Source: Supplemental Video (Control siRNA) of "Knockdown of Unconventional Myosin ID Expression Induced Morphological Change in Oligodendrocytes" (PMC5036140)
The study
The authors grow primary rat oligodendrocytes, the myelin-forming cells of the central nervous system, on their own in culture. They examine when and where the motor protein Myo1d is present, and use siRNA against Myo1d to test what it does in these cells.

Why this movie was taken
It is the control for time-lapse imaging of Myo1d knockdown. Cells at 3 days in differentiation medium were transfected with a universal negative control siRNA. Three hours later they were labelled with calcein AM (green), a dye that fills living cells and shows their cell bodies and processes. The culture is mixed in maturity. Single panel, confocal, one field. Images were captured every hour; the video covers 4 to 12 h after transfection, with the time printed below the panel. Many video frames are therefore repeats or transitions. No scale bar; the paper gives fields of 3.969 × 10^5 µm² for its counts, but does not say that this video shows such a field.

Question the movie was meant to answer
What happens to the shape and processes of individual cells over the hours after control siRNA transfection?

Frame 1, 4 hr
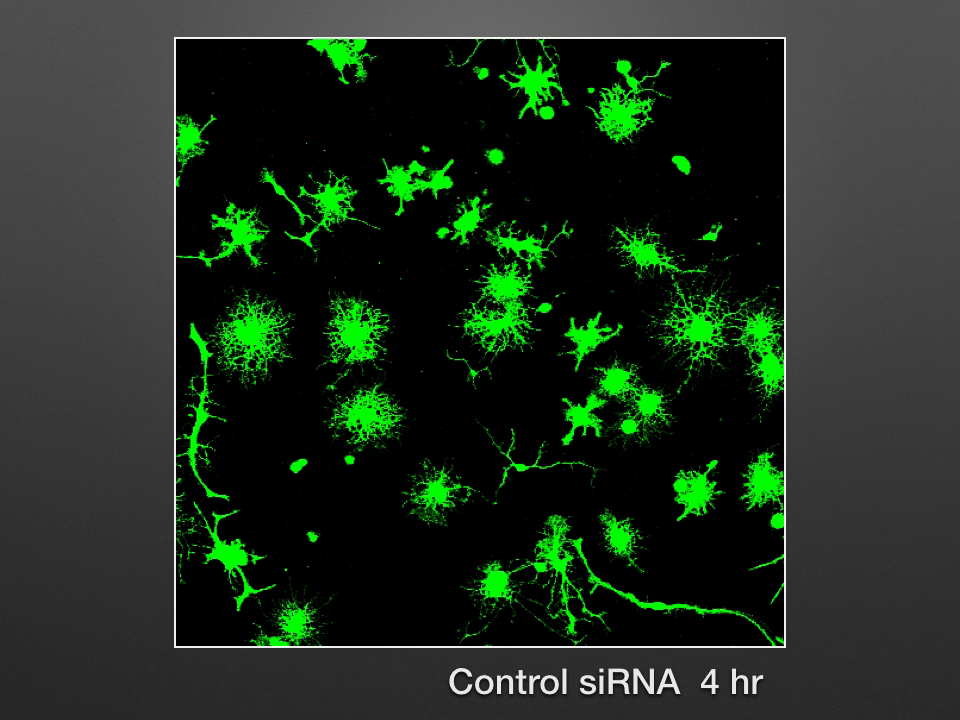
Oligodendrocytes, the myelin-forming cells of the central nervous system, here differentiate without neurons, so their branching follows an intrinsic programme rather than contact with axons. In culture, precursors with a few slender processes become multipolar cells, then extend dense networks of branches that later support flat, myelin-like membrane sheets. Microtubules hold up the main branches, while actin drives the fine tips and sheet edges. Membrane and myelin proteins must also be carried outward, a job in which a membrane-binding actin motor such as Myo1d could plausibly take part. These cells received non-targeting siRNA, so they should keep their Myo1d, and any change they show sets the baseline of ordinary remodelling plus transfection and imaging stress.

Four hours after transfection, the cells are alive and span several stages. Intact cells with active esterases trap calcein out to their finest twigs. One small cell has only a few long, thin processes, as a precursor does; others carry short, stout arms; many have radial, interconnected arbors typical of more mature oligodendrocytes. Small, rounded cells lack processes and may be poorly attached or stressed. Two very long, thick cells could be another cell type. Thin sheets hold little dye, so calcein probably under-reports them.

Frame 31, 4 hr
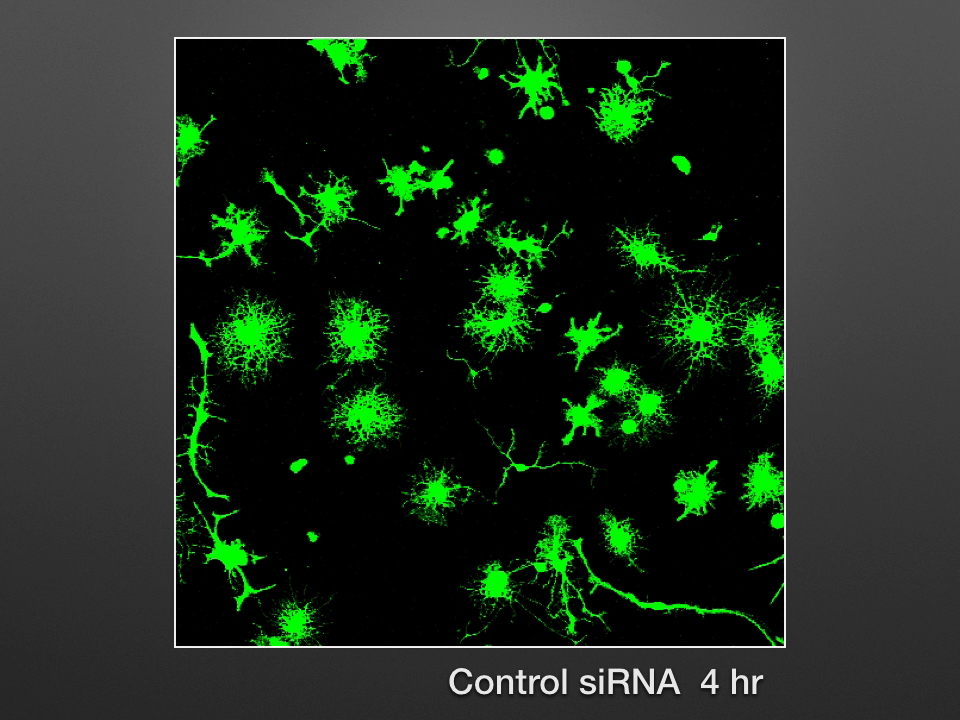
The oligodendrocytes show no change here, because the clock still reads 4 hr and this is the same hourly capture held on screen. Every arbor, down to the finest twigs of the large radial cell and the slender arms of the precursor-like cell, is identical, so no biological time has passed. The stillness therefore says nothing about how stable the processes are. In living oligodendrocytes, actin-rich tips generally extend and retract within minutes, so even the real hourly steps will record only the net result of many such excursions. What the movie can test is whether whole branches and arbors are kept, lost or enlarged from one hour to the next, with this 4 hr state as the reference for each cell.

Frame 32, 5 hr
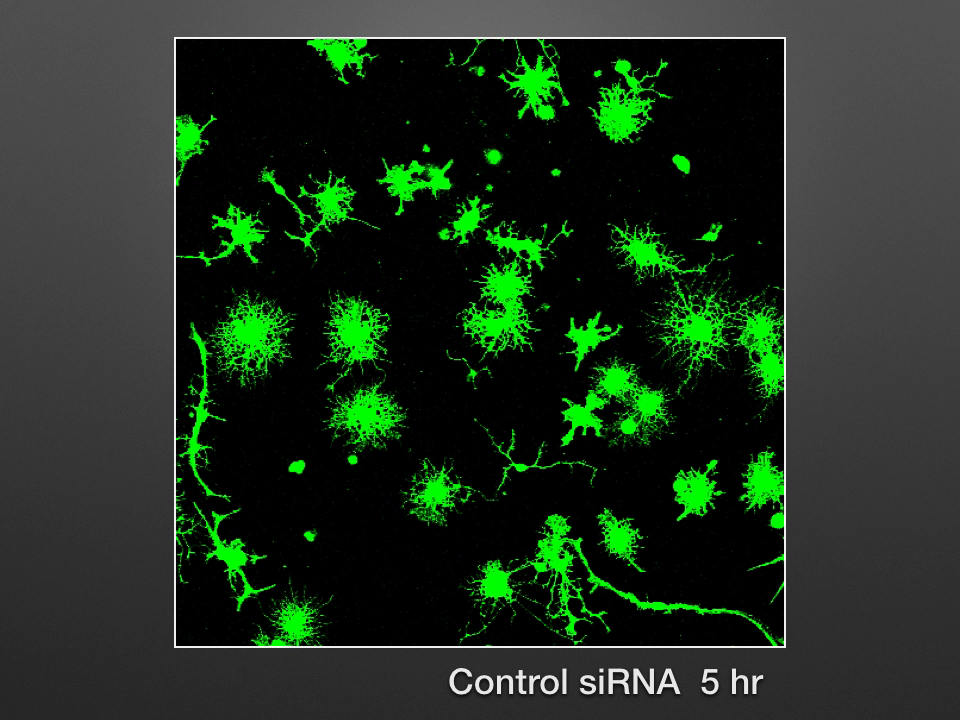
Over this first real hour the control oligodendrocytes keep their architecture. Radial arbors, stout-armed cells and the precursor-like cell's slender arms occupy the same positions, so the main branches, probably microtubule-supported, persist. Nearly every arbor becomes brighter, and the calcein-filled area of the field rises by about a tenth. The extra signal mostly follows twigs that were already faintly visible, so continued dye loading or a detection change explains it better than new branching. The stout multipolar cell at upper left is an exception: its filled area falls by about a tenth as its fine fringe thins.

The clearest loss is the small cell beside the paired arborised cells, which an hour ago had a filled spindle-shaped body and a short, thin process at each end, a shape that would fit an immature cell. It is now a faint remnant with one process stub; the other process has gone dark. Its membrane probably failed and leaked dye, although partial detachment is possible. Its arborised neighbours stay intact, which suggests an isolated loss rather than general toxicity. The long, thick cell on the left has thinned at its upper end, perhaps beginning to withdraw.

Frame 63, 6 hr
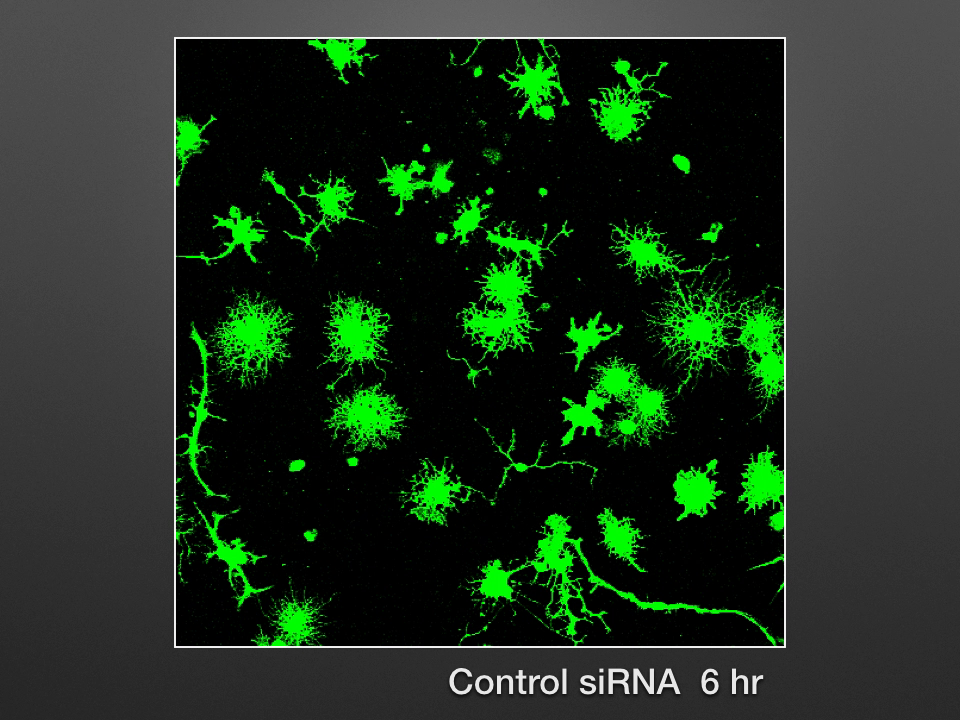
Through the second hour most control oligodendrocytes hold their arbors while a few change. The large radial cells and the slender precursor-like cell keep almost every main branch, consistent with a durable, probably microtubule-based scaffold. The compact cell at lower right becomes more solid as the gaps between its short branches fill, yet its longer spikes still end where they did. Withdrawal into the soma is therefore unlikely; a swelling cell body, membrane spreading between the branches, or simply a higher dye content fits better, and calcein cannot separate these. The stout multipolar cell at upper left does lose fine spikes while keeping its long process, which favours tip withdrawal or emptying there, since most other cells still look brighter than at the start.

A process-free cell in the upper middle fades from a filled disc to a faint ghost, probably by dye leakage or detachment. Losses thus remain concentrated in small cells without branched arbors, presumably the weakly attached or stressed ones. The long, thick cell on the left has not shortened further, so my suggestion that it was withdrawing is not supported.

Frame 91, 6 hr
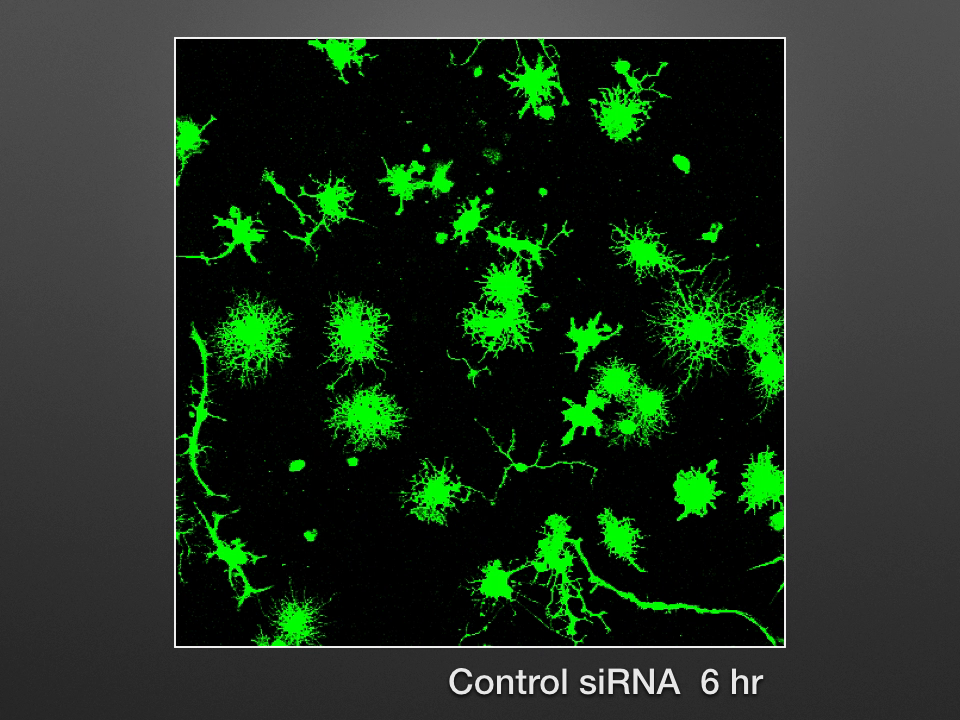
The oligodendrocytes have not changed, because the clock still reads 6 hr and this is the same hourly capture held on screen. The identical arbors and twigs therefore say nothing more about how stable the processes are.

The held view does help with one earlier question. The two small cells that lost their signal still have faint, mottled remnants at their original sites, one in the upper middle and one beside the paired arborised cells, where a stub of process also remains. A cell that had floated away would leave little or nothing behind, so these cells more likely died in place: the plasma membrane failed, soluble calcein escaped, and a residue of dye stayed in the attached corpse. Partial detachment out of the confocal plane remains possible, and without a death marker the movie cannot settle it.

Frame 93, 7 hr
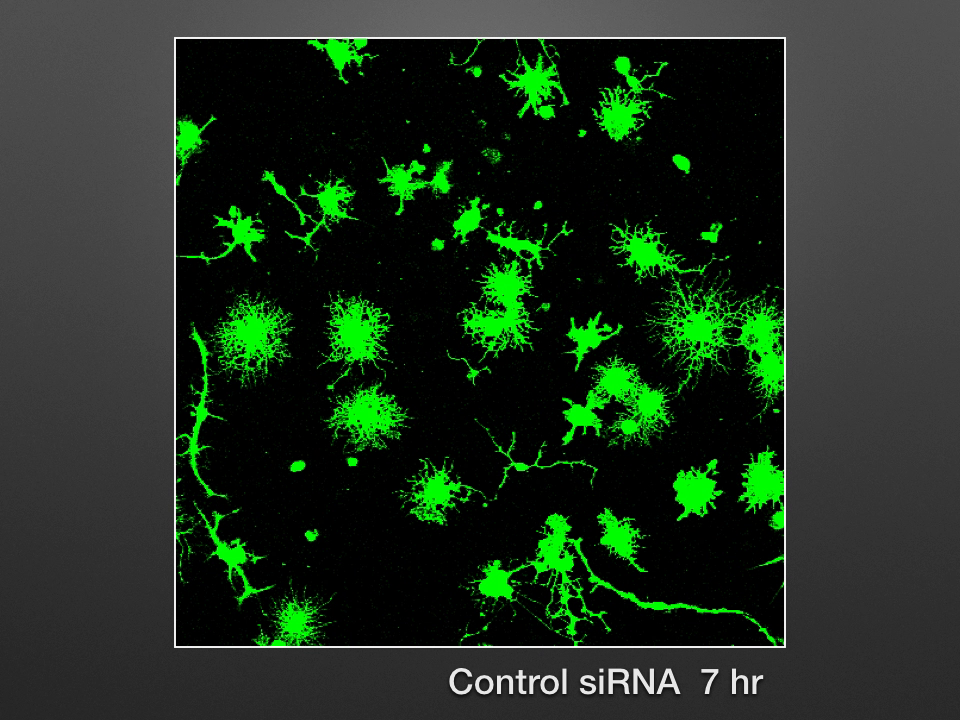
The control oligodendrocytes are diverging: radial, densely branched cells and the precursor-like cell keep their main branches, while some stout or compact cells lose fine outline. In the stout-armed cell beside the right-hand group the lower arms become thinner, yet their tips stay where they were and the cell keeps its link to its neighbour. Thinning with fixed tips points to cytoplasm leaving attached arms, not to the arms being pulled in. The compact cell above the central pair does lose side spikes and becomes smoother, which fits retraction there. In the upper field, one of two adjoining short-armed cells loses the sharp edge of its upper arm and shrinks. With Myo1d presumably intact, this is baseline remodelling or stress.

Smooth, rounded lobes begin to stand out on compact cells in the lower field, including the branching cluster. They may be blebs or swelling, where membrane is pushed out from a weakened cortex, although adhering round cells could look similar. Several small rounded bodies have shifted since the last capture, near the centre and beside the upper-right arborised cell, and are probably loose cells or fragments drifting. The mottled remnant in the upper middle has stayed put, supporting death in place there.

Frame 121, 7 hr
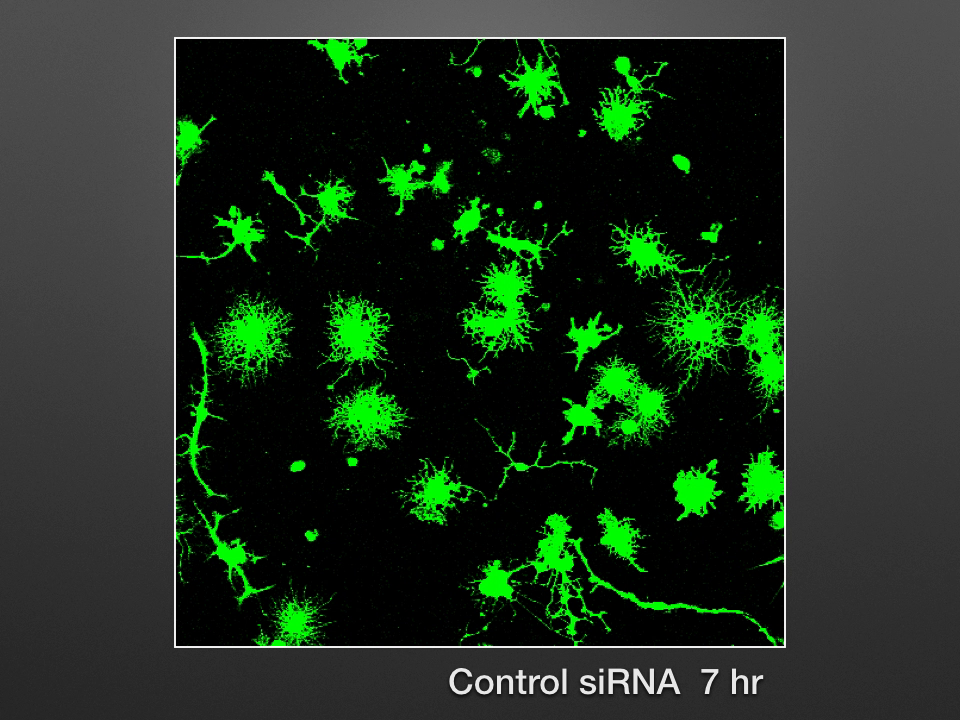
The oligodendrocytes do not change here: the clock still reads 7 hr, and every arbor and thinned arm is the same hourly capture held on screen. No biological time has passed, so whether the stout-armed and compact cells go on changing, stall or recover can be judged only at the next capture.

The held view does limit one inference. These two cells still fill solidly with calcein, unlike the mottled remnant in the upper middle, so their membranes have probably not failed outright. However, somata and main branches are displayed at saturation, so a partial dye leak, or thickening as cytoplasm flows back from thinning arms, would not show. Arbor outline is therefore a more reliable guide to these cells' state than calcein intensity.

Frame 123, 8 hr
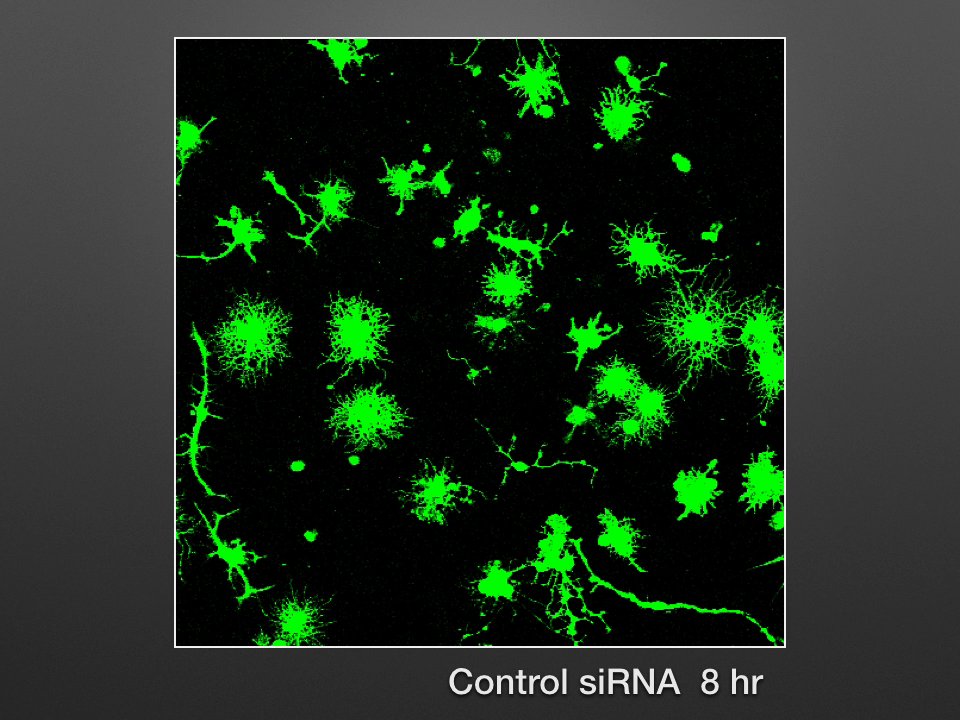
Two control oligodendrocytes lose most of their calcein this hour, probably because their plasma membranes have failed. The lower cell of the central pair drops to about a third of its filled area, leaving a patchy soma with broken traces of its branches. These traces still mark the old radial outline, so the dye left before the arms could withdraw. Its upper partner keeps a sharp arbor, which argues against a focus shift or general fading.

The stout-armed cell beside the right-hand group follows a similar course. Its arms, already thinner an hour ago, are now dim traces that still reach almost to their old tips, around a soma that keeps a filled core. It too has lost dye along standing arms, with little withdrawal, and losses are no longer confined to cells without arbors.

The precursor-like cell's arms become more uneven, with swellings along and at the ends of side arms; one upper side arm is shorter, and the lower arm is broken near its tip. This could be cytoskeletal stress with local swelling, or falling dye content. The rounded lobes on the lower compact cells grow more distinct, and one now stands out on the cell at lower right. Most radial cells persist, so some loss belongs to the control baseline.

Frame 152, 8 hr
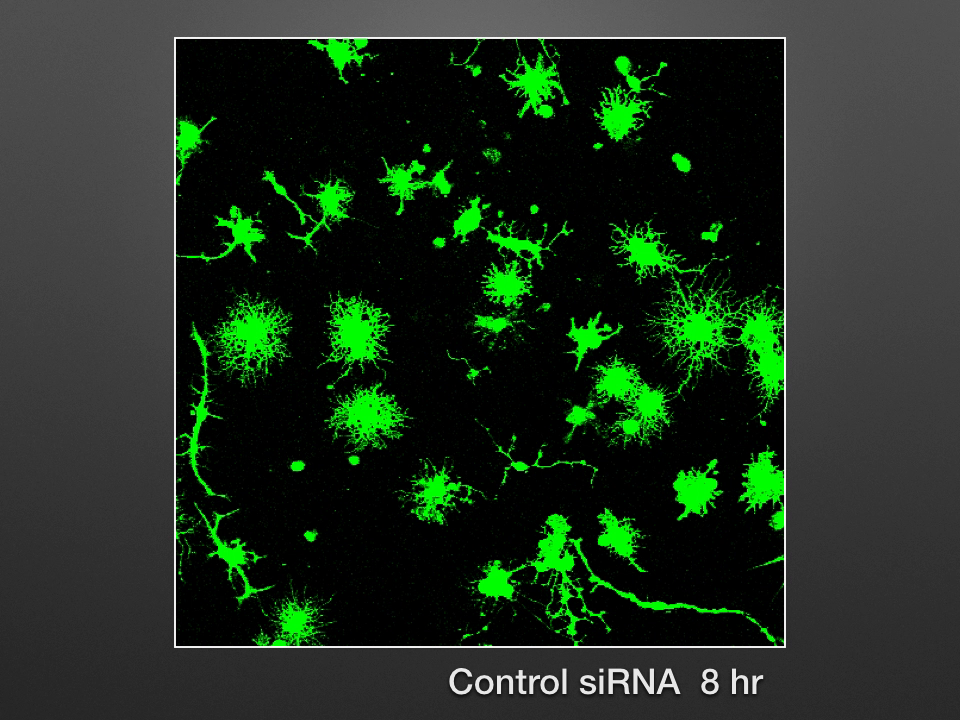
The control oligodendrocytes do not change here: the clock still reads 8 hr, and every arbor and remnant belongs to the same hourly capture. The fading cells have not stabilised; no biological time has passed.

The held view helps to separate two states. The stout-armed cell beside the right-hand group keeps a well-filled core, so it retains more calcein per unit of cell body than the patchy lower cell of the central pair, and its membrane may be only partly leaky. If the whole cytoplasm had simply leaked, core and arms should dim together, unless saturation hides a loss in the core; emptying of the arms toward the cell body is the alternative. The precursor-like cell keeps a filled soma, and its right-hand arm is continuous between the swellings. That fits local thinning and beading of a living process, perhaps from microtubule disruption or altered membrane tension, better than whole-cell dye loss. The next capture can test whether either cell recovers.

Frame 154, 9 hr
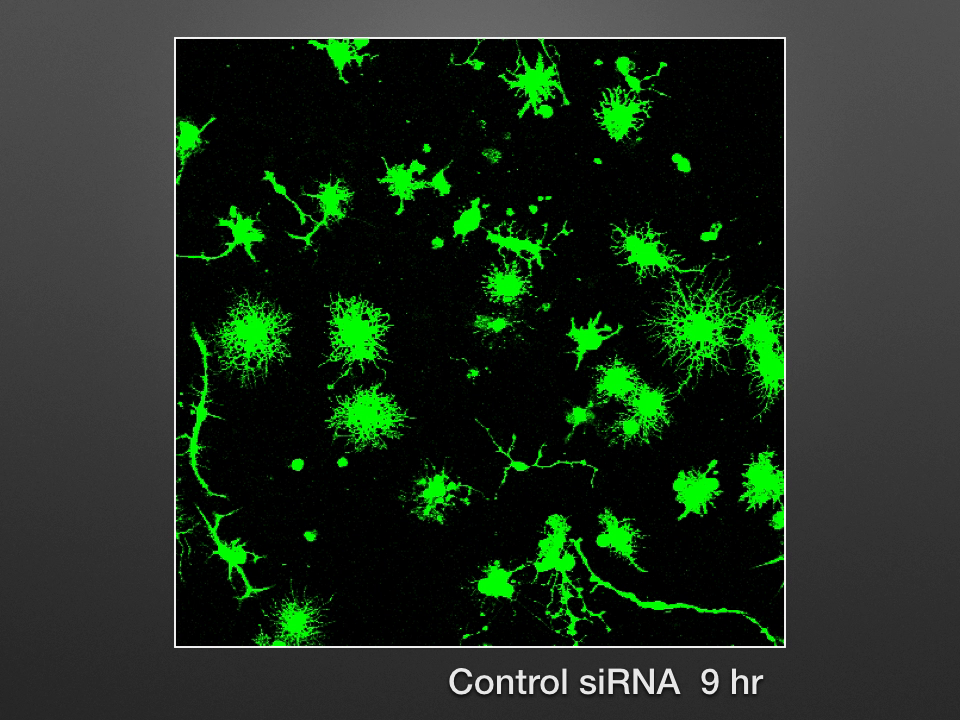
The control cells show little recovery and some further degeneration. The precursor-like cell's upper-left arm fills more evenly along its former path, so cytoplasm or dye content along a process can fluctuate while the process stays intact. Its other swellings remain, the shortened side arm does not re-extend, the lower arm is still broken near its tip, and the soma is enlarging, so the cell as a whole has not returned to its earlier form.

The two failing cells do not recover. The lower cell of the central pair stays patchy, and the stout-armed cell beside the right-hand group dims further as its arms fade where they stand. The tiny central cell's thread breaks into faint dots, so another process-bearing cell is losing its arbor. The arborised cell left of the precursor-like cell loses about a sixth of its filled area and becomes lumpy and patchy, perhaps beginning to leak or fragment.

Rounded lobes persist on several compact cells in the lower field. These may be blebs, where membrane separates from a weakened or contracting actin cortex, although adhering round cells could look similar. Most large radial arbors persist.

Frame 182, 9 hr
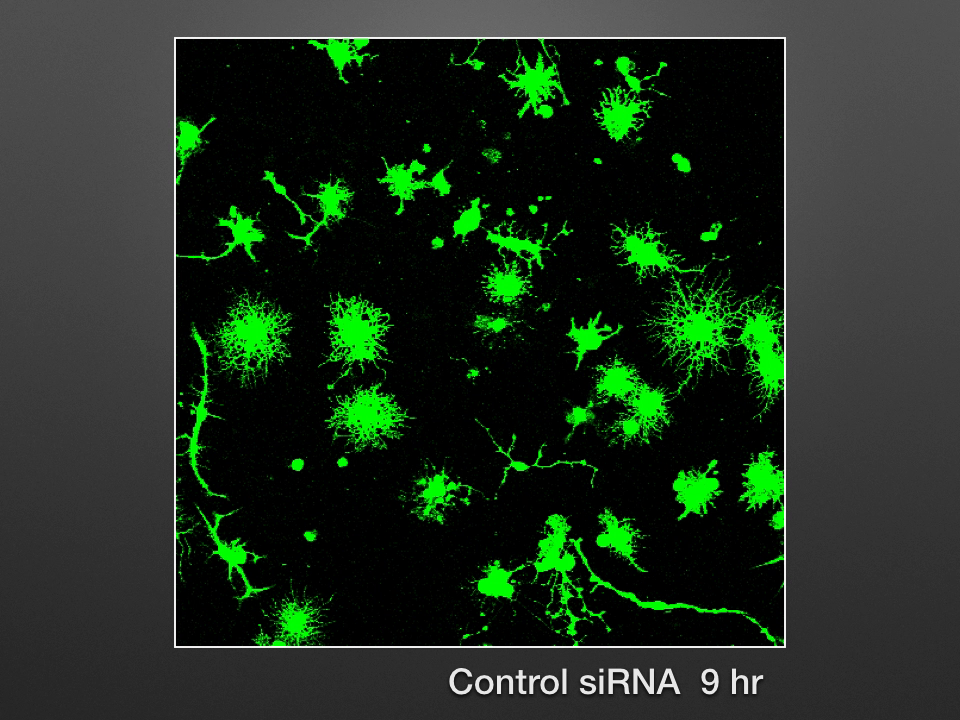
The control oligodendrocytes do not change here, because the clock still reads 9 hr and this is the same hourly capture. Whether the possible blebs grow or resorb remains untested.

The held view does sharpen two readings. The precursor-like cell's lower arm is continuous for most of its length and is broken only near its tip, much as at the previous hour, so the damage there is local and there is no clear recovery of that arm. In the two failing cells, a compact bright core sits within a fainter, mottled zone. Their cytoplasm has probably lost most of its calcein while a condensed soma or nucleus retains some. Without a nuclear or death marker, shrinkage of a still-living soma cannot be excluded, especially in the stout-armed cell.

